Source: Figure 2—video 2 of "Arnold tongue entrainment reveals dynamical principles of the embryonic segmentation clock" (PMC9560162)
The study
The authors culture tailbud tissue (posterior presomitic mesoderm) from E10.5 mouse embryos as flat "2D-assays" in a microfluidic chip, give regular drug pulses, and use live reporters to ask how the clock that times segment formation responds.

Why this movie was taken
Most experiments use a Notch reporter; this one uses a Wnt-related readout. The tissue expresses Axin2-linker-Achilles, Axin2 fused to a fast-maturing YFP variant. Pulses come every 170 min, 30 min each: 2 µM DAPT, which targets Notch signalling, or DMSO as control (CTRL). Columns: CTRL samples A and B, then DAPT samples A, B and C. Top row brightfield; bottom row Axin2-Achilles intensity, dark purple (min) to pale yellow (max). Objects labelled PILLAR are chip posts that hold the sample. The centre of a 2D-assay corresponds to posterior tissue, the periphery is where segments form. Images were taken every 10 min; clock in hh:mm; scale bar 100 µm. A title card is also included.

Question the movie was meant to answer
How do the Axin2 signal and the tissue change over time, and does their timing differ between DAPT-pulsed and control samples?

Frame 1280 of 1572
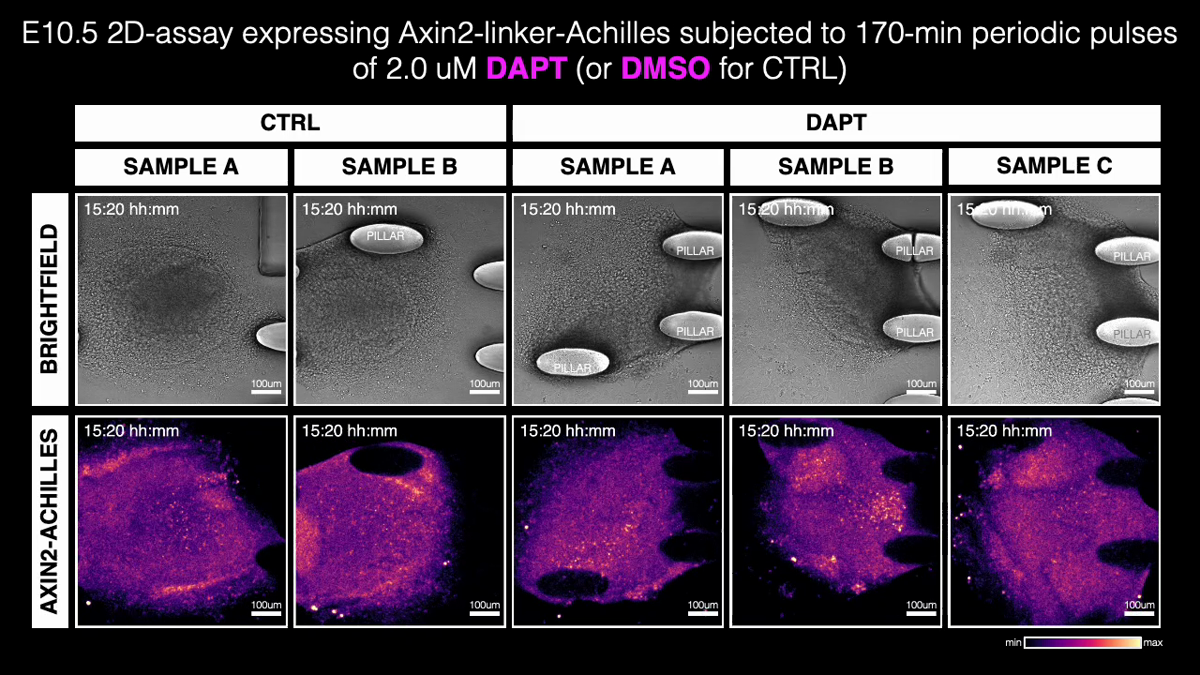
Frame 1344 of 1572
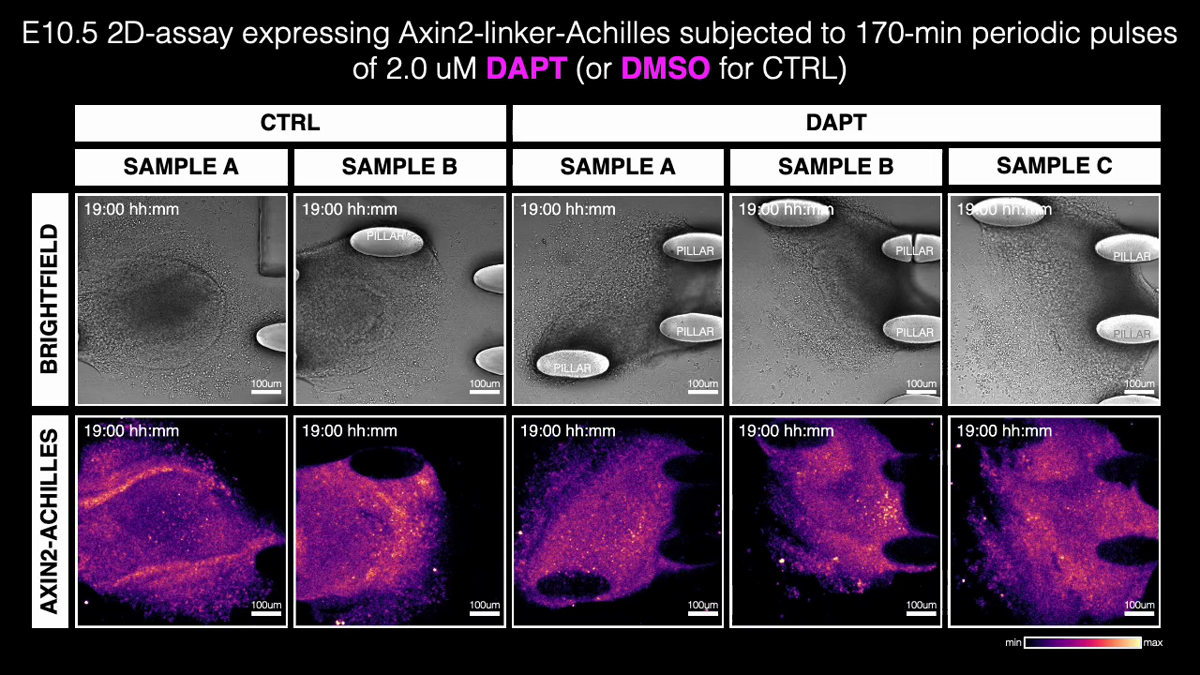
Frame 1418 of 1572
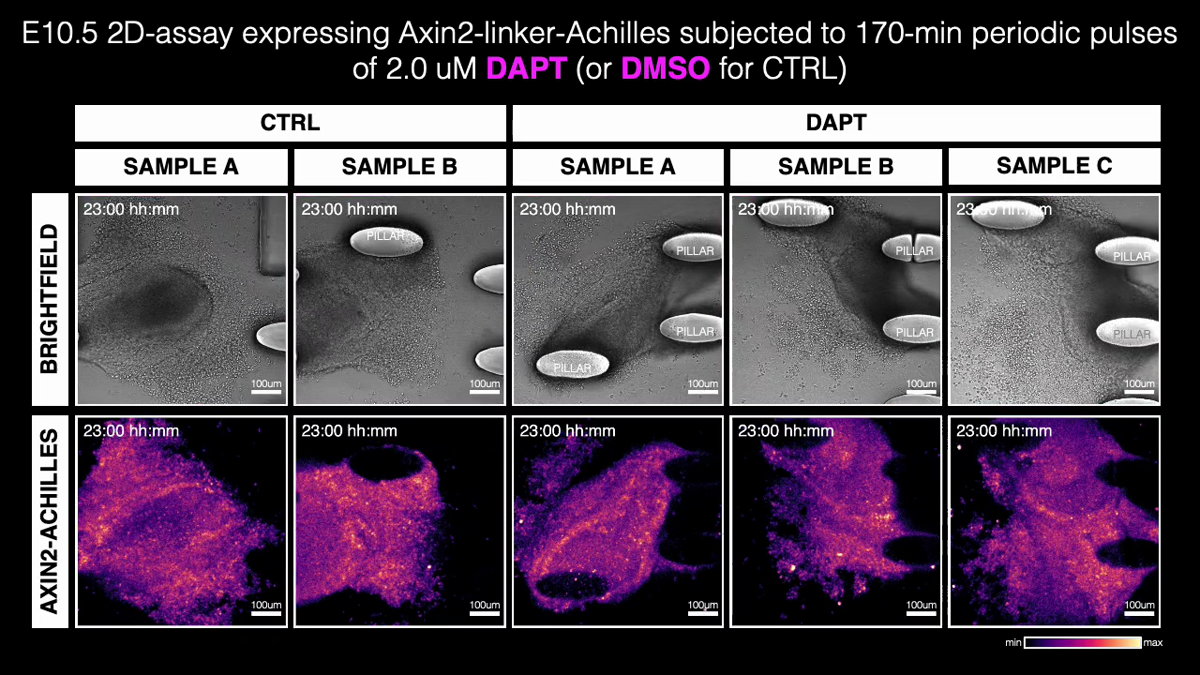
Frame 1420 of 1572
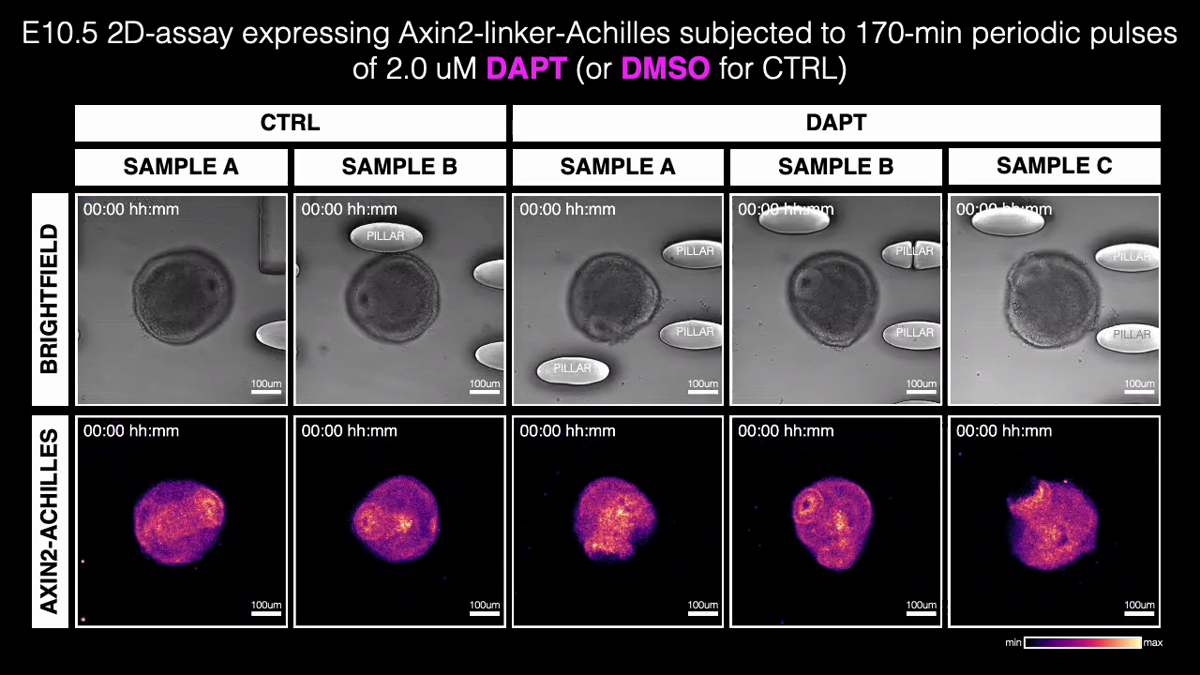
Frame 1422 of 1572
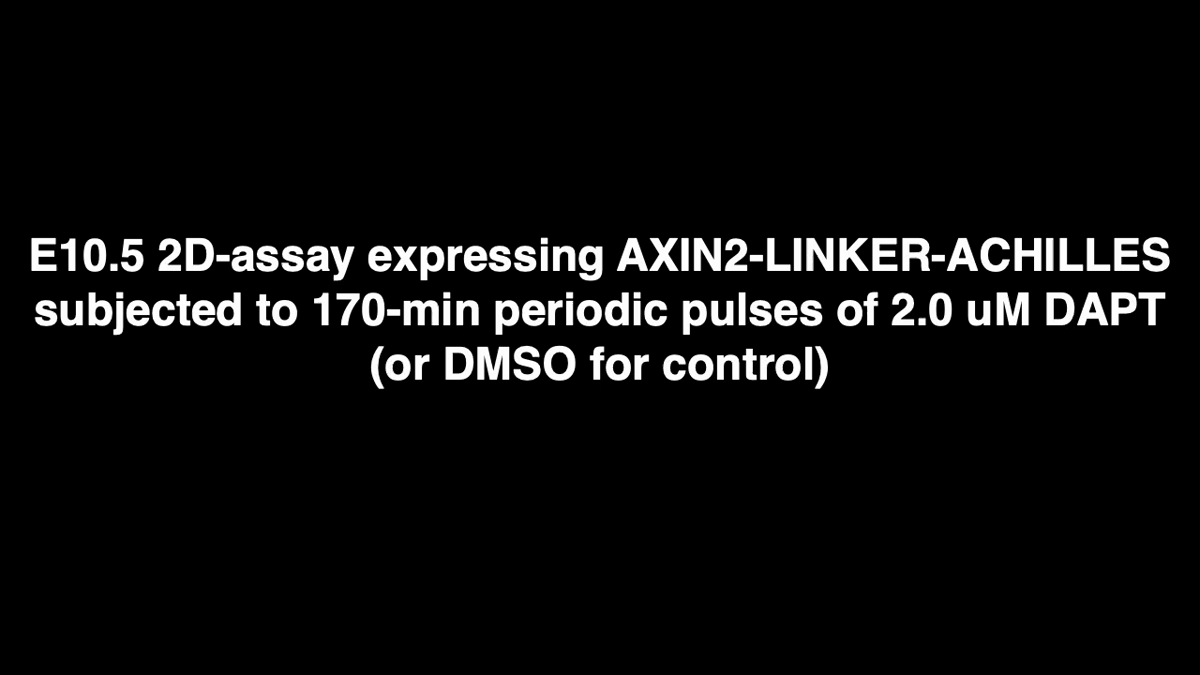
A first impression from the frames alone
The Axin2 rhythm lengthens only after several DAPT pulses, and crests begin before the next dose. The measured crests in the notes put both groups near two hours until about 10:00. DAPT explants then crest at intervals near 170 min (A: 13:50, 16:40, 19:40, 22:30), while controls on the same DMSO schedule stay near two hours. DAPT C's band is already building before the 16:30 and 19:20 doses, so it is not a direct reaction to each dose. Locking to the pulse period fits. An alternative is that repeated partial Notch inhibition simply lengthens the intrinsic period to a value that happens to lie near 170 min. The long latency would fit either slow locking or cumulative inhibition, and a single forcing period cannot separate them.

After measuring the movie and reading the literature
Axin2 rhythm locks late to drug pulses
In mouse tailbud tissue given a Notch-blocking drug every 170 minutes, the Axin2 rhythm of all three treated explants shown stays near two hours for about ten hours or more and then changes to the drug's interval; the paper already plots this switch.

What cannot be shown comes first. Axin2 was filmed at one pulse interval, in one experiment, and pulses were never stopped, so locking of Axin2 itself is inferred. The cause of the late switch is untested.

The observation holds. I merged the movie's three repeats, inverted the colour scale and measured mean Axin2 signal per explant. From 200 to 640 min all five explants cycle at 113-122 min. After 800 min, 3 of 3 DAPT explants fit 171, 171 and 175 min; control B stays at 123 min, and control A has too little rhythm left to judge. The DAPT fits beat random-walk surrogates, and crest times for DAPT A match the first reader's within 10 min.

At pulses 6-8 the three DAPT explants share a phase (R 0.96-0.97), mostly just before the crest. The fit to the pulses is approximate: crest intervals range from 150 to 220 min in DAPT C after 770 min, and phase still drifts slowly. The signal does rise before the dose, but this could be recovery from the previous one, so it does not exclude a direct response. Better evidence is that pulses 1-4 produced no step in the signal (0.02-0.06 units in 3 of 3).

The reader said one interval cannot separate locking from cumulative slowing. True of this movie. With LuVeLu, a Notch reporter, the paper shows periods following pulses from 120 to 180 min, including shortening at 130 min, though differences at 120 and 140 min are not significant, and slow recovery after release. In the movies I measured, late lengthening recurs in LuVeLu (2 of 2) and Mesp2 (2 of 2) DAPT-170 explants and in 0 of 3 of their controls. Entrainment is the best explanation.

It is not new. Figure 2-figure supplement 1 plots the switch: Axin2 period near 120 min until about 600 min, then near 180 min. Figure 2D also includes a third control near 181 min, and its Axin2 comparison has p=0.107.

One plotted detail is not discussed in the text I read. LuVeLu DAPT explants are already at 166-170 min between 200 and 640 min (2 of 2), when Axin2 is at 114-122 min (3 of 3). A lagging Wnt oscillator would bear on the authors' speculation that entraining Notch changes Wnt period. But Axin2 controls also run faster than LuVeLu controls (113-117 against 141-142 min), so a fast batch is at least as likely; my simulation of larger mismatch was inconclusive. I put true uncoupling at about one in six. Sonnen et al. 2018 could not be read.

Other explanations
1. Cumulative Notch inhibition gives about 170 min whatever the schedule. Against (LuVeLu): medians track 120-180 min pulses, with significant shortening at 130 min (p=0.003); released samples recover. The authors do infer a partial intrinsic change but in the direction of the pulse rhythm, with no consistent slowing. Not tested in Axin2. About 6%.
2. Direct response to each dose. For: late DAPT signal is high during the pulse (0.65-1.17 units above flanks in 3 of 3, 2nd highest of 17 time shifts), which a crest or a response would both give. Against: at pulses 1-4 the same measure is 0.02-0.06 in 3 of 3, and LuVeLu rhythm persists after release. About 6%.
3. Artefact (display, focus, growth, pulse-linked imaging). Against: no step at early DAPT pulses or DMSO pulses beyond the spread at other times; several ROIs and cut-offs agree; authors' own traces agree. For: a small shared fast component (HF correlation up to 0.64), and sharp pulse-time dips in the paper's Mesp2 trace show pulse-linked signal changes do occur. About 2%.
4. Developmental slowing. Against: CTRL B stays at 123 min, but that is one control, and the paper's Fig 2D has a third, unshown control at about 181 min. About 3%.

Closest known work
Nearest is the source itself, PMC9560162 (opened): plots the same switch. Left as new: only the unremarked difference in latency between Axin2 and LuVeLu, itself visible in its Fig 2-S1B.
PMC12448123 (opened by keyword): entrains LuVeLu and Axin2-Achilles with metabolic pulses, stroboscopic maps; different drive; no DAPT lag in the passages read.
PMC2686089 (opened by keyword): sustained DAPT reduces Axin2 mRNA in mouse PSM, with residual caudal expression possibly Notch-independent; altered Wnt lengthens clock period; fixed tissue, no pulses.
Sonnen et al. 2018 (Notch/Wnt entrainment, cited by the source): not read; an id tried from memory was not in the collection and searches did not find it. It may already report Axin2 under DAPT pulses.

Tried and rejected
Pulse-step artefact: none at early DAPT or DMSO pulses; late DAPT excess cannot be told from a crest. Common imaging artefact: small fast component only. Detrend dependence: two regimes at all cut-offs. Centre/periphery mixing as the cause of the early 120-min rhythm: both regions give 110-122 min in DAPT. Chance fit: rejected except CTRL A late. Early in-phase crests as evidence of locking: rejected, CTRL A and DAPT A correlate 0.77 early, so explants start in step. Pre-dose rise as proof of anticipation: rejected. Wavelet ridge before about 300 min: not used, distorted by the initial transient. Detuning simulation as an explanation of latency: inconclusive.

